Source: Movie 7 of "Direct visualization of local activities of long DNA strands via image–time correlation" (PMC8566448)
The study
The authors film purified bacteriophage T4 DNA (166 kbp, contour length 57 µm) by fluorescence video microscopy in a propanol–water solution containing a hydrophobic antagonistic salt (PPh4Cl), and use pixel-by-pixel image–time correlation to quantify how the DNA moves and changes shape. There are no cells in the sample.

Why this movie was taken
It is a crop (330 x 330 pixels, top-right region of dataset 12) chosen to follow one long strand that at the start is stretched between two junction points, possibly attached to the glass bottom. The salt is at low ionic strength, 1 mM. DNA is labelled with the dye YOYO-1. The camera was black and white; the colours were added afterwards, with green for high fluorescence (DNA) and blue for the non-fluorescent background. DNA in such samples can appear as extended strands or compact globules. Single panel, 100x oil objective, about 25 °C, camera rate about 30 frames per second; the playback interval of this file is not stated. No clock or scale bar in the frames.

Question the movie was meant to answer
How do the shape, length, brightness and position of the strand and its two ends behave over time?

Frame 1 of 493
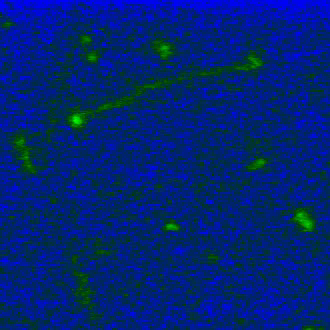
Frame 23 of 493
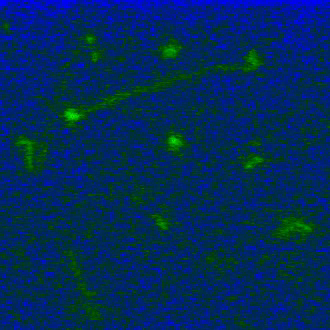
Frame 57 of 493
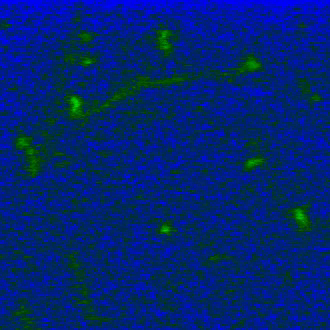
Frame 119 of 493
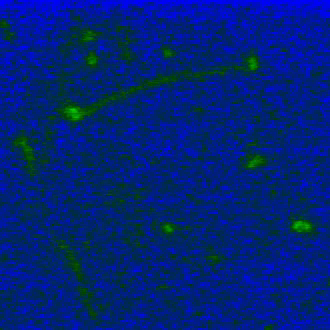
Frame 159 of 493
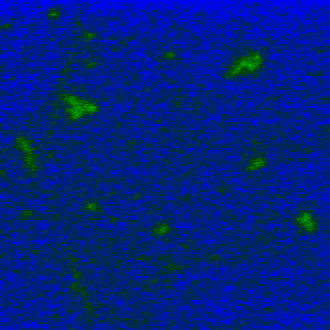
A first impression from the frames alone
A swelling sits on the stretched strand and appears farther along it before leaving. Seen: a diffuse bulge on the strand around 71 and a compact spot about an eighth of the span farther along at 85, gone from the strand by 94. Free bodies elsewhere cover roughly a quarter of the span in a similar number of frames. Inference: if it is one body, it was slowed and guided by the strand, as in transient entanglement, hooking or sliding of one DNA on another. A travelling slack bulge or knot is less likely because it lifts off. Two unrelated visitors remain possible.

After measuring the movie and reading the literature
A drifting DNA clump visits a stretched strand
In one event in one movie, a loose clump of DNA, or possibly two, overlaps a stretched DNA strand twice, is seen clear of it in between and leaves sideways, so what the paper's figure labels as an unevenly stretched strand looks like a passing visitor; whether the strand slowed or steered it could not be shown.

This is one event on one strand: a long DNA held at two bright ends, with other DNA drifting nearby. What could not be tested comes first. The images have one colour and no depth, so contact is unproven, and slowing by the strand was tested on too few positions to decide.

The swelling around frame 71 and the spot at 85 are both real. After straightening the strand, an extra blob stands above the empty-strand level in frames 66-76 and 84-92. The two frames between them, 82-83, tell most: a hazy body sits about 19 px above the strand, which runs unbroken beneath it. It returns onto the strand, moves back by about 10 px rather than onward, and leaves sideways in 93-95 towards a fixed spot. A bulge or knot of the strand would not do this. The blob is most likely a separate body, less likely a loose arm of DNA held at that spot, whose brightness stays raised until about frame 123. One body or two is not settled.

Slowing and guidance are not shown. Displacement along the strand equals that of free bodies at five of seven lags, but is smaller at lags of 8 and 20 frames (8.3 against 12.8 px, 14.2 against 19.9 px; 5 and 7 pairs), which leaves room for some slowing. A simulated free walker starting at the strand stays that long in about 0.3-0.5 of runs, with depth ignored. The strand looks bent under the body in episode 2, beyond all 95 comparison windows, but not once 18 px around the body are excluded; the first episode shows no bend. Hooking remains possible at about 0.25.

Visits of this kind appear in 2 of 3 other movies opened. In Movie 1 bodies overlap the strand near frames 138-141 and 204-215 and move off. In Movie 9 a body stays on a strand for over 35 frames at a speed inside the range of off-strand streaks. Movie 2 was only sampled.

The paper already plots the event. Fig. 13 row C matches frames 81, 86, 91 and 96, and the row above 61-76, but the caption reads 'locally non-uniform stretched strands'. What is left as new is a correction of that one row: its unevenness is probably light from another body, not a property of the strand. It says nothing on the paper's other strands. The nearest outside paper opened concerns contacts moving in dense entangled DNA. Two-colour or depth-resolved imaging would settle contact.

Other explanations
1. Transient hooking or entanglement. For: strand bent under the body in episode 2, 26.9 deg (10 px excluded) and 19.5 deg (14 px), above all 95 null windows; small displacement at lags 8 and 20. Against: bend falls to 14.4 deg (25% of null) and 11.2 deg (39%) with 18 and 22 px excluded; the body's own light (radius about 8 px) can pull the traced line, though wide exclusion would also miss a truly local kink; episode 1 is flatter than null. About 0.25.
2. Two unrelated visitors. For: diffuse then compact, weak 77-81. Against: faint haze just above the strand in 77-83. About 0.35; compatible with the best explanation.
3. Travelling slack bulge, knot or uneven stretching of the strand (the paper's label). Against: off-strand blob in 82-83, sideways exit, strand unbroken afterwards. About 0.05.
4. Loose arm of DNA held at the fixed spot. For: tail joins the spot in 94-97, haze points to it in 76. Spot brightness: 7,548 +/- 1,368 before, 9,771 in 94-101, still about 9,500 in 104-123, then about 5,000 in 124-130. A rise fits a visitor that lodges there and leaves, but single earlier frames were as high (10,201 at 77; 11,149 at 90), so an arm moving into focus is not excluded. About 0.15-0.2.
5. Processing artefact: below 0.02.
Rivals overlap, so these do not sum to one.

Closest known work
Nearest: PMC8566448 (source; figures viewed and passages read): the same frames plotted in Fig. 13, labelled non-uniform stretching. Left as new: only the re-reading that the non-uniformity is a separate body.
PMC11841032 (opened in passages): nondirectional, subdiffusive migration of entanglement loci along lambda DNA; shares a contact moving along DNA, differs in being in a dense entangled matrix and persistent.
PMC6432451 (opened in passages): review of entangled DNA and reptation; no isolated visit of a coil to a stretched strand in the passages seen.
PMC3510455 (abstract only): RecA filament sliding on DNA; protein-mediated.
Six searches found no paper on a free coil brushing an isolated stretched strand, which is weak evidence.

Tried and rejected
Strand deflection: raw offset in 84-92 (mean 10-13 px) also occurs without a body (6-9% of null frames at or above 13 px). Bend test positive at 10-14 px exclusion, lost at 18-22 px. Single-frame bend in episode 1 ranges from 13.8 to -12.1 deg, no consistent tent. A wide blob search was captured by a fixed spot and had to be restricted, so positions depend on the search window. Movie 9 as a guidance test: main on-strand body -1.3 to -1.4 px/frame (90% range -2.5 to -0.8), weaker on-strand streaks -1.8 and -3.4; off-strand streaks -0.8 to -4.9, several poorly fitted; no distinction. Single-frame tracking there was too noisy to use (rms 29 px at lag 1). Movie 9 on-lane excess is more frequent than off-lane (0.31 against 0.08-0.09 of frames above 18), which would favour association, but strand fluctuation inflates the on-lane, so it decides nothing.

